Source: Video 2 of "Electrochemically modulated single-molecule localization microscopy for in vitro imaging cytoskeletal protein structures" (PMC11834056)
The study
The authors combine a potentiostat with a single-molecule localization microscope and test whether a redox-active dye can be used for super-resolution imaging of purified microtubules and actin filaments on a transparent indium tin oxide (ITO) electrode.

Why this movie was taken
It is a zoom-in of a wider field (Movie S1) on one sample microtubule from porcine brain, in vitro, with no cells. The microtubules (0.2 mg/mL, in buffer with Taxol) are stained with 3.6 nM cresyl violet, whose oxidized form is fluorescent and reduced form is not; some dye is also in solution and on the electrode. Grey level is dye fluorescence (594 nm excitation, wide-field). The electrode potential is swept from 0.0 V to −0.7 V and back at 0.1 V/s, 16 cycles of 14 s each. Exposure is 0.2 s per frame, acquired continuously, about 224 s in total. Single panel, individual camera pixels visible; no clock or scale bar. Typical microtubule length is about 2 µm.

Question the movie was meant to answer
How does the fluorescence of dye on a single microtubule behave over time during repeated potential cycling?

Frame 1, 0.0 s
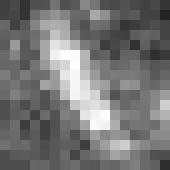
The filament is a single microtubule assembled from purified porcine brain tubulin: αβ-tubulin dimers stacked into protofilaments that close into a hollow tube about 25 nm wide. In cells, microtubules grow and shrink as their tubulin hydrolyses GTP; here Taxol holds the lattice together, so growth or shortening should contribute little. Cresyl violet, a cationic dye, labels the polymer, probably helped by tubulin's acidic surface and C-terminal tails. The sweep toward −0.7 V should drive electrons from the ITO into the dye, giving its non-fluorescent reduced form, and the return sweep should allow reoxidation. The experiment therefore asks whether dye on one microtubule can be switched repeatedly, and whether the signal survives 16 cycles.

At the start, nominally 0.0 V, much of the bound dye appears to be oxidized, because the microtubule stands out as a continuous, nearly straight band, its apparent width set by diffraction. The dye signal is uneven: strongest along the middle and in a patch further along, fading toward both ends. With nanomolar dye, this probably reflects sparse, uneven binding or molecules in different emitting states, rather than gaps in the lattice. Weaker fluorescence around the filament fits dye in solution and on the electrode.

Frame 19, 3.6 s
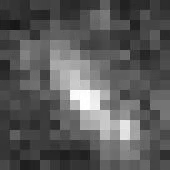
Individual cresyl violet molecules on the microtubule are probably switching on and off independently, on top of any sweep-driven reduction. The polymer's fluorescence does not fall smoothly: it rises at 0.6 s, drops at 1.2 s, flares again around the middle at 3.0 s and is weaker at 3.6 s. The strongest patch also moves from place to place along the lattice, as expected if a few emitters dominate each 0.2 s exposure. Blinking, binding and unbinding, or redox exchange could each cause this. A spot beside the filament bright only at 2.4 s fits dye briefly on the electrode.

The surrounding dye, which pools many molecules, fades more evenly: by just over a tenth up to 3.2 s, then to about 70% of its starting level at 3.6 s. If the sweep began with the movie, the ITO is now near −0.36 V, so the faster last step probably marks the start of reduction, while the slow early loss could equally be bleaching or dye leaving the surface. On the microtubule the flicker is too large to separate these. The filament keeps its general course, so fading at one end more likely reflects fewer emitting dyes than tubulin loss.

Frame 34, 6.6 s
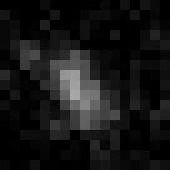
Most of the cresyl violet is now probably in its reduced, dark form, because fluorescence falls on the microtubule and in the surrounding dye together. The drop is steepest between 4.0 and 4.6 s, roughly −0.40 to −0.46 V if the sweep began with the movie, and the surroundings are almost dark by 5.6 to 6.0 s. This exceeds the earlier flicker and supports the reduction only suspected at 3.6 s. Bleaching could contribute; recovery on the return sweep would argue against it as the main cause.

The middle of the microtubule still emits, and its brightest patch keeps shifting, so some bound dye remains oxidized. Tubulin may hold these molecules too far from the ITO for quick electron transfer, or the middle may simply carry more dye. The slight brightening at 6.6 s is within the flicker. One end has nearly vanished, but it glowed weakly again at 5.2 s, which favours dye switching off over lattice loss.

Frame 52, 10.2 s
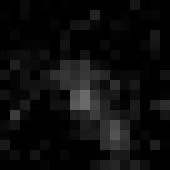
The bound cresyl violet stays mostly in its reduced, dark form through the sweep's turning point. If the sweep began with the movie, the ITO reached −0.7 V at 7.0 s and is now back near −0.38 V. The microtubule loses much of its remaining fluorescence between 6.6 and 7.2 s, flickers at a low level, and is faintest at 9.6 s, while the surrounding dye stays dark throughout. Reversing the potential therefore has not yet restored emission. This lag would be expected if the ITO is still too negative to reoxidize the dye, or if electron transfer from bound dye is slow. Bleaching remains possible until recovery is seen.

A few dyes still emit along the lattice. At 10.2 s the middle brightens and a separate patch lights further along, where there was little signal at 6.6 s. This is within the flicker, so it is not yet evidence of reoxidation, but emission along the same line suggests that the Taxol-stabilized polymer persists in the dark stretches.

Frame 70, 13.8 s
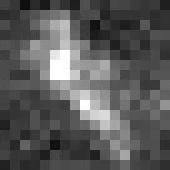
The cresyl violet is being reoxidized to its fluorescent form, on the microtubule and in the surrounding dye together. Emission stays low until 11.4 s, turns up by 12.0 s and climbs through 13.8 s, well beyond the earlier flicker. This recovery rules out irreversible bleaching as the main cause of the dark phase, although fresh dye binding from solution could add to it. It is not yet complete: at 13.8 s the surrounding dye has regained only about two thirds of its starting brightness.

If the sweep began with the movie, half of the signal is lost near −0.43 V but half has returned only near −0.16 V. Such hysteresis would fit slow electron transfer between dye and ITO, or reduced dye that needs time to reoxidize. A sweep that started about 1.4 s after the movie would give the same asymmetry with no lag at all, and one cycle cannot tell these apart.

Dye again marks a nearly continuous line, including the stretch that was dark at 10.2 s, so the Taxol-stabilized lattice evidently persisted. The intense patch there builds from 13.2 s, probably from a few strongly emitting dyes rather than extra tubulin. About one cycle has now passed.

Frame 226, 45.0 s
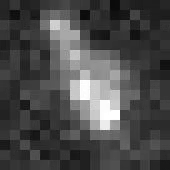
Cresyl violet on the microtubule is still switching reversibly: bound dye has been reduced and reoxidized twice more, with dark phases around 22 and 36 s. In the second, emission drops sharply between 31.2 and 33.0 s, stays low through 38.0 s while the surroundings go almost black, partly returns by 39.8 s and is strong by 41.6 s. The same order each time, repeating every 13.9 s, makes electrode-driven redox the best explanation.

Recovery is not complete, however. In these bright phases the lattice averages about a quarter dimmer than in the opening seconds and the surrounding dye about a third dimmer, so some dye has bleached, left the surface or stayed reduced since the start.

The lag also recurs: the polymer is much brighter now, near −0.34 V on the negative-going sweep, than at 39.8 s, near −0.19 V on the return, if the sweep began with the movie. Slow reoxidation would explain this, as would a late sweep start.

Residual emission lies mostly around the middle near 22 s, but between 33.6 and 36.4 s a site toward one end outshines it, so survivors are not confined to the middle. After recovery, strong patches persist in and beyond the middle, whereas the patch intense at 13.8 s is no longer dominant. Different bound dyes probably dominate each cycle, on a lattice that keeps its general course.

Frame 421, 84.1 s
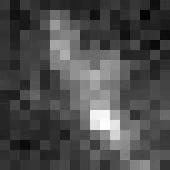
Cresyl violet on the microtubule completes three more reversible redox cycles, but some bound dye resists the switching. A site beyond the middle stays lit from 46 to 53 s and again from about 61 to 66 s, several times brighter than most of the lattice, and is the strongest emitter again at 70.3 s. Dye there may be held too far from the ITO for quick reduction, be shielded by tubulin, or be replaced by fresh oxidized dye. Its recurrence qualifies my idea that different dyes dominate each cycle: some sites probably retain or repeatedly recruit dye.

The last cycle follows the usual order: bound dye still emits at 73.7 s, has largely gone dark with its surroundings by 75.5 s, except for weak emission near the same site at 77.3 s, begins returning by 80.7 s and recovers through 84.1 s. Outward at 73.7 s, near −0.43 V, the polymer is far brighter than on the return at 80.7 s, near −0.27 V, so the lag persists. At the same phase of the cycle it is about as bright at 84.1 s as at 70.3 s, so loss within one cycle is small or offset by fresh dye from solution.

The far end, faint at 45.0 s, is marked again, which argues against tubulin loss there.

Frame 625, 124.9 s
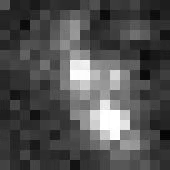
Cresyl violet still switches reversibly on this microtubule at the end of the ninth cycle. At the same phase, near 0 V, the bound dye is at least as bright at 124.9 s as at 111.1 s, one cycle earlier, so oxidized dye is regenerated or replaced from solution. Over longer times dye is being lost: the surroundings in their bright phase have faded by about a quarter since the second one, while the lattice has changed little over that span.

Dye goes dark between 114.5 and 116.3 s, is faintest around 119.7 s and recovers mostly after 123.1 s. The polymer is bright near −0.34 V outward but still dim near −0.19 V on return, so the lag persists.

Survivors appear at several places. Around 105 s, bound dye stays unusually bright at and near the middle through the dark phase; the patch beyond the middle emits at 118.1 and 121.5 s and dominates now; and a site nearer the opposite end shines at 116.3 s. Local tubulin surroundings or chance binding could explain these survivors. A weak spot beside the middle, clear at 84.1 s and again from 123.1 s, has accompanied every bright phase so far. That persistence fits a tubulin fragment or second short filament lying against this one better than dye passing over the ITO.

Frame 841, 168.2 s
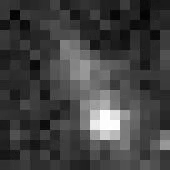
Cresyl violet is still being reduced and reoxidized on this microtubule after twelve cycles, but a few dyes stay emitting for many seconds. From about 132 s one site near one end lights while the rest of the polymer is dark, brightens further as the other dye returns, and stays intense until 143.5 s before disappearing within a second. From about 144 to 149 s a site in the middle stays lit through the next dark phase. Single molecules or small clusters that escape reduction, then bleach, detach or are finally reduced, would behave this way.

Over the last cycle bound dye glows at 154.3 and 156.1 s, is largely dark with its surroundings by 157.7 s, and returns along the same line from 164.7 s. At the same phase, 168.2 s has a much stronger patch beyond the middle than 154.3 s, but a weaker middle. That fits a few dyes switching or exchanging at a favoured site rather than tubulin rearrangement; a flare near one end at 164.7 s has also faded by 166.3 s. Averaged over the bright phases, the lattice is now somewhat dimmer than in the early cycles after the first, so a slow loss of dye is emerging.

Transitions keep the same place within each 13.9 s cycle: 157.7 s falls near −0.49 V outward and 164.7 s near −0.20 V on the return, if the sweep began with the movie. Their slightly early clock times reflect a repeat just under 14 s, not altered redox kinetics.

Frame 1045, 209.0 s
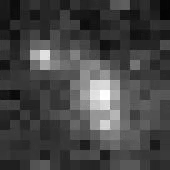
Cresyl violet on this microtubule still switches reversibly at the start of the sixteenth and last cycle. At the same phase, bound dye is at least as bright at 209.0 s as at 195.2 s, so oxidized dye is regenerated or replenished from solution from one cycle to the next. Across the whole recording the loss is clearer: in recent bright phases the lattice averages about a fifth to a quarter dimmer than in the second and third, and the surrounding dye has faded by a similar fraction. Dye leaving, bleaching or failing to reoxidize could each contribute.

Emission falls between 198.6 and 200.4 s, nearly vanishes at 202.2 to 203.8 s, and returns from 205.6 s. Emission is similar at 200.4 s, near −0.60 V outward, and at 205.6 s, near −0.28 V on the return, so the dark phase still lags the nominal turning point by about 1.4 s, as in earlier cycles. This needs either slow reoxidation or a sweep that began after the movie.

One site just beyond the middle emits at 200.4 s, is among the first to recover at 205.6 s and dominates at 209.0 s, replacing the patch bright at 168.2 s. Local retention or easier reoxidation could explain this. A spot beside the filament flashes at 209.0 s close to where one glowed in the first two cycles, probably dye on the ITO or on a tubulin fragment. One end is faint again, but it was marked at 195.2 to 197.0 s, which suggests dye variation rather than tubulin loss.

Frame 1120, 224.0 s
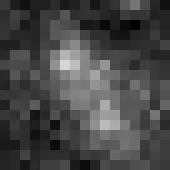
Cresyl violet completes its last cycle with the switch still working. Dye on the microtubule glows at 211.4 s, is largely dark with its surroundings by 214.0 s, stays low through 219.0 s, and marks the polymer clearly again by 221.4 s. All sixteen dark phases were followed by recovery, so oxidized dye is regenerated or replaced from solution. The recovered level is lower than at the start: the final bright phase averages about 60% of the opening brightness on the lattice and about half in the surroundings, with most of that loss in the first cycle and a slow decline since.

Both transitions fall at the same points of the 13.9 s cycle as in the first, so the redox response itself shows no measurable slowing. The constant lag behind the nominal turning point remains either slow reoxidation or a late sweep start.

The site dominant at 209.0 and 211.4 s does not regain dominance. At 224.0 s separate patches toward each end are strongest, so those dyes probably exchanged, bleached or stayed dark. The spot beside the filament was gone by 211.4 s, fitting transient dye. Dye again marks the lattice toward both ends, so the Taxol-stabilized polymer shows no clear shortening, although one end has become faint and the other runs out of the field.

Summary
Cresyl violet bound to this Taxol-stabilized microtubule acts as a reversible redox label: the oxidized dye emits, and reduction near the electrode darkens it. At 0.0 s, dye marks the polymer as a nearly continuous line. Emission on the microtubule and around it falls at about 4.0–4.6 s, stays low at 10.2 s and returns from 12.0 s, so bleaching cannot be the main cause of the dark phase. All 16 cycles repeat this every 13.9 s, with bright periods near 43, 71, 126, 168 and 210 s. The transitions hold a constant place in the cycle, and the dark phase is always centred about 1.4 s after the nominal turning point; slow reoxidation or a sweep that began after the movie would both explain that. Within bright phases, dye flickers and the dominant site changes, probably through blinking, exchange or independent redox switching. Dye returns along the same general course through 224.0 s, so the lattice apparently persists, although dye patches cannot report every tubulin.

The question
The movie answers this clearly for reversible switching and partly for its mechanism and durability. Fluorescence on the single microtubule rises and falls once per potential cycle, with flicker on top; 0.0, 10.2 and 13.8 s show the first switch, 198.6–209.0 s a late one. The paper's control microtubule, without potential cycling, flickers but shows no such alternation, which ties the switching to the electrode. Brightness is partly lost: the lattice's bright phase drops by about a quarter after the first cycle, then declines slowly to about 60% of the opening level, and the surrounding dye to about half. The wider field shows the same steady decline, whereas the control did not fade over 224 s. Light alone is therefore a less likely cause than dye leaving, incomplete reoxidation or damage linked to cycling, if the illumination was equal. Without a recorded potential, exact switching voltages and the origin of the lag remain unresolved.

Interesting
1. The lattice has favoured emitting sites. A region beyond the middle is strong at 0.0, 45.0, 70.3, 126 and 168.2 s and present at 224.0 s. Tubulin surroundings or lattice defects may retain dye, or a few dyes may stay there by chance. Recurrence is fairly certain, the cause is not. Test by mapping localizations over many microtubules, with and without tubulin's C-terminal tails.

2. Some dye escapes switching. Single sites keep emitting while most of the lattice is dark: beyond the middle at 46–53 and 61–66 s, at the middle around 105 s and at 144–149 s, and near one end at 132–137 s, where it stays bright until 143.5 s. Binding may shield dye or hold it away from the ITO, or fresh dye may bind. The observation is secure, in several cycles and at different places; the mechanism is a guess. Test with potential steps of different lengths and height measurement.

3. The polymer apparently tolerates repeated reduction, since dye still runs toward both ends at 224.0 s. Taxol may keep the lattice intact, but subtle damage would be invisible, one end has grown faint and the other leaves the field. I am moderately confident. Test with covalently labelled tubulin, without Taxol, and with electron microscopy after cycling.

